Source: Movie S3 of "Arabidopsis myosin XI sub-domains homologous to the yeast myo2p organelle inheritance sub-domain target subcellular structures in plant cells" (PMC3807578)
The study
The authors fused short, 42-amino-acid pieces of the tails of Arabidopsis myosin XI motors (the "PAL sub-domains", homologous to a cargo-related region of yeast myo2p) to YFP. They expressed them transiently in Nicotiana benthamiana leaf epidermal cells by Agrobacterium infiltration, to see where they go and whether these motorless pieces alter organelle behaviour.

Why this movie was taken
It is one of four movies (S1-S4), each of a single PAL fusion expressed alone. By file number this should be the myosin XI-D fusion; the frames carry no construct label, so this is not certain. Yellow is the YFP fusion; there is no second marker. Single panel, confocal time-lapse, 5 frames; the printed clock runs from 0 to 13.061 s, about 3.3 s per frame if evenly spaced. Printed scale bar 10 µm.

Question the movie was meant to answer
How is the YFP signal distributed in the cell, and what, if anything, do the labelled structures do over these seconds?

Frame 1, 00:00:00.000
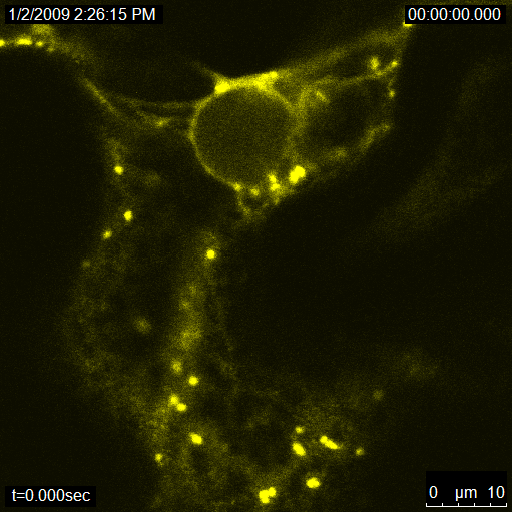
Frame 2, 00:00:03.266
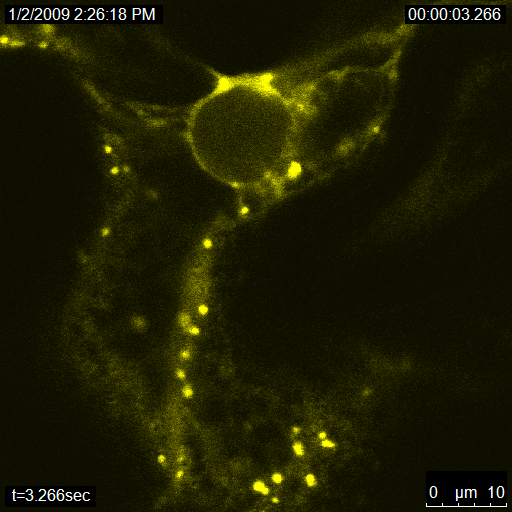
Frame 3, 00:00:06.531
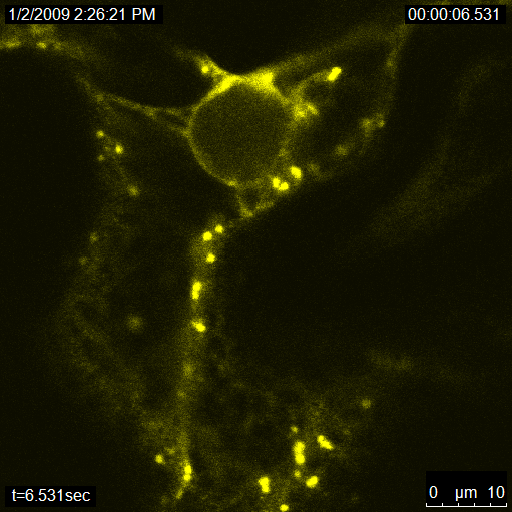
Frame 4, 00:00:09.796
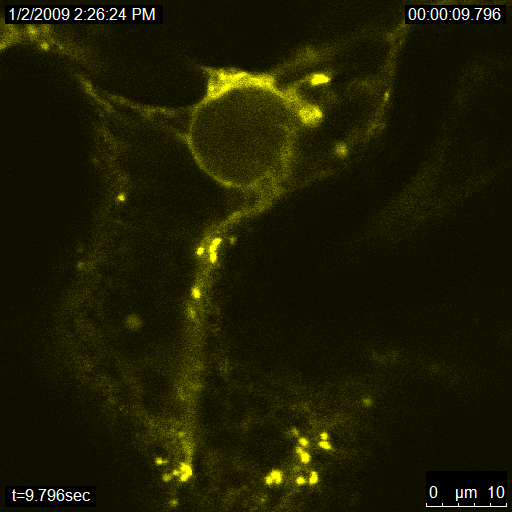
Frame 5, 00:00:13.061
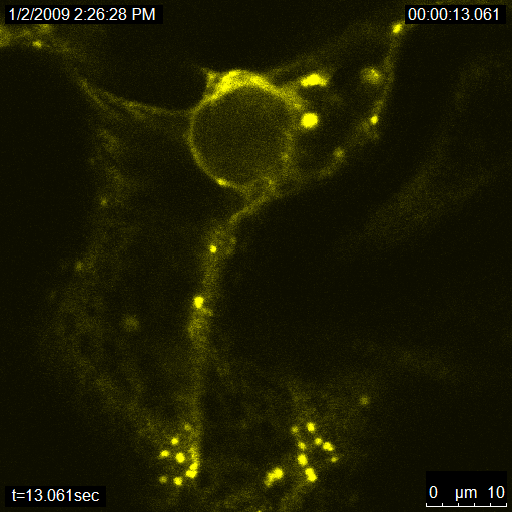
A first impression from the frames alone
Perinuclear cytoplasm rounds up from a loose patch to a compact bright ball as the neighbouring strand fails. A diffuse thickening at 3.3 and 6.5 s becomes a mottled sphere nearly 3 µm wide at 9.8 s and a compact, clipped body of about 2 µm at 13.1 s. Compaction within seconds and without a measured rise in total signal suggests gathering of existing material. It begins in the same vacuolar pocket and interval as the strand interruption, so cytoplasm freed from a lost strand branch could be rounding into a bulb. Other readings are coalescing organelles, protein condensation, or a strand running in depth and seen increasingly end-on.

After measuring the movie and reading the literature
Bright ball beside nucleus: probably clustered organelles
In one leaf cell, seen in a single optical slice, a fuzzy patch beside the nucleus gave way within about ten seconds to a bright ball roughly 1 to 2 micrometres wide, more likely labelled organelles (probably Golgi) gathering or moving into focus than loose cytoplasm rounding up, though the movie cannot prove which.

What cannot be settled comes first. The movie has one cell, one slice, one label and five frames, with no depth series, organelle marker or vacuolar-membrane marker. The cause of this single event is therefore inferred.

Leaf epidermal cells stream vigorously: Golgi and other organelles run along cytoplasmic strands that meet at the nucleus, and can enter or leave the slice between frames 3.3 s apart.

The shape sequence is real. A loose thickening right of the nucleus (frames 2-3) becomes a mottled mass (frame 4) and then a compact ball (frame 5). Fitted width falls to about 1.3 x 1.1 µm; the quoted 2 µm is the outline of a saturated object with 115 clipped pixels.

The claim that signal does not rise is half right. From frame 2 to frame 4, almost unclipped, the bleaching-corrected box rises from 75 to 119 k and the local-background disc from 17 to 56 k. From frame 4 to frame 5, the compaction itself, the box is unchanged within error even after restoring about 18 k lost to clipping. Other measures speak against a simple gain: uncorrected box sums are equal in frames 1 and 4, fitted flux falls, and neighbouring upper-right regions brighten too while the left dims.

My best reading, about even odds, is organelles gathering, partly by entering the slice. Spots are visible in the patch beforehand; the final flux equals about 2.4 to 4.4 single dots; and the upper neighbour, a multi-dot body, brightens from 39 to 80 k. The main rival is a preformed body or tilted region coming into focus, which the falling fit flux and regional brightening favour. Movie 1 has a body that widens and loses clipping at near-constant flux, with a caveat on tracking; Movie 2 has a cluster unravelling. The exact sequence occurs in 0 of 3 single-fusion movies examined.

The strand link is only coincidence. The arc fades in frames 2-3, but its end carries a different bright body and it may simply have left the plane. The ball's extrapolated peak, about three times the patch's, also sits poorly with rounding of nearly incompressible cytoplasm (inference).

The paper reports vesicle motility and XI-D overlap with Golgi, and Fig. 6D shows a bright block against a nucleus; it does not discuss this event. PMC4411111 proposes bulbs when strands fail. What would be new is a live instance, which these data do not establish. Unsaturated z-stacks with Golgi and tonoplast markers would decide. Interest is low.

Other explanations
(a) One preformed body, or this part of the cell, moving into focus: about 0.30. For: width falls as peak rises; fitted flux does not rise; upper-right regions brighten together while the left dims. In Movie 1 a tracked body goes from 46 clipped px to 0 and from 95 to 180 px area at flux 18-24 k, though it reaches the cell edge there and the automatic track could have joined another object. Against: separate spots and mottling in f3-f4; left nuclear rim steady. (b) Cytoplasm freed by a failed strand rounding into a bulb: about 0.10. For: arc fades in f2-f3 as the patch thickens; f4-f5 signal compatible with conservation. Against: gain f2-f4; fitted f5 peak about 600 (extrapolated beyond the clip, Gaussian assumed) versus a smoothed patch peak of about 202 in f2, about threefold; the arc's end holds a different body about 35-40 px away. (c) Strand seen end-on: about 0.05; faint round spots in the pocket fit, the final brightness does not. (d) Tonoplast bulb: about 0.03; size range fits, no membrane resolved. (e) Fusion-protein aggregate or condensate: about 0.02; Fig. 6D has a bright perinuclear block, but no test here.

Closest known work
Nearest opened: PMC3807578 (source): motile Golgi-associated XI-D PAL puncta and a bright perinuclear block in Fig. 6D; left as new is only the time course of 1 body appearing, with cause unknown. Nearest to the bulb idea, opened at passages: PMC4411111, bulbs of 1-10 µm holding cytoplasm, proposed to accommodate material when transvacuolar strands fail to elongate; left as new would be a live strand-to-bulb event, which is not shown here. PMC3438137 (opened at passages): spherical bulbs in N. benthamiana under DMP1-eGFP, over days. PMC2504477 (opened at passages): fast streaming in nucleus-oriented strands. PMC1802837 (opened at passages): myosin XI tails on mobile organelles; nothing on clusters in returned passages. PMC8514473 (opened; cluster/aggregate/clump no match). PMC5853478, PMC1190192, PMC13680970: abstract openings only. No paper with this exact sequence found in 7 searches of open literature.

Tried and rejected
Rejected: stage drift (at most 2.5 px); a display-gain step (nuclear and frame means fall smoothly); bleaching as the cause of a rise. Conserved signal across the whole sequence is disfavoured by corrected box and disc, f2-f4, but not rejected for f4-f5. Not claimed: transfer of the lower dots to the ball (no track). Not rejected: local depth shift. The nuclear bleaching reference may itself include some depth change, and the ball apertures in a check follow hand-placed centres; the fixed box does not.

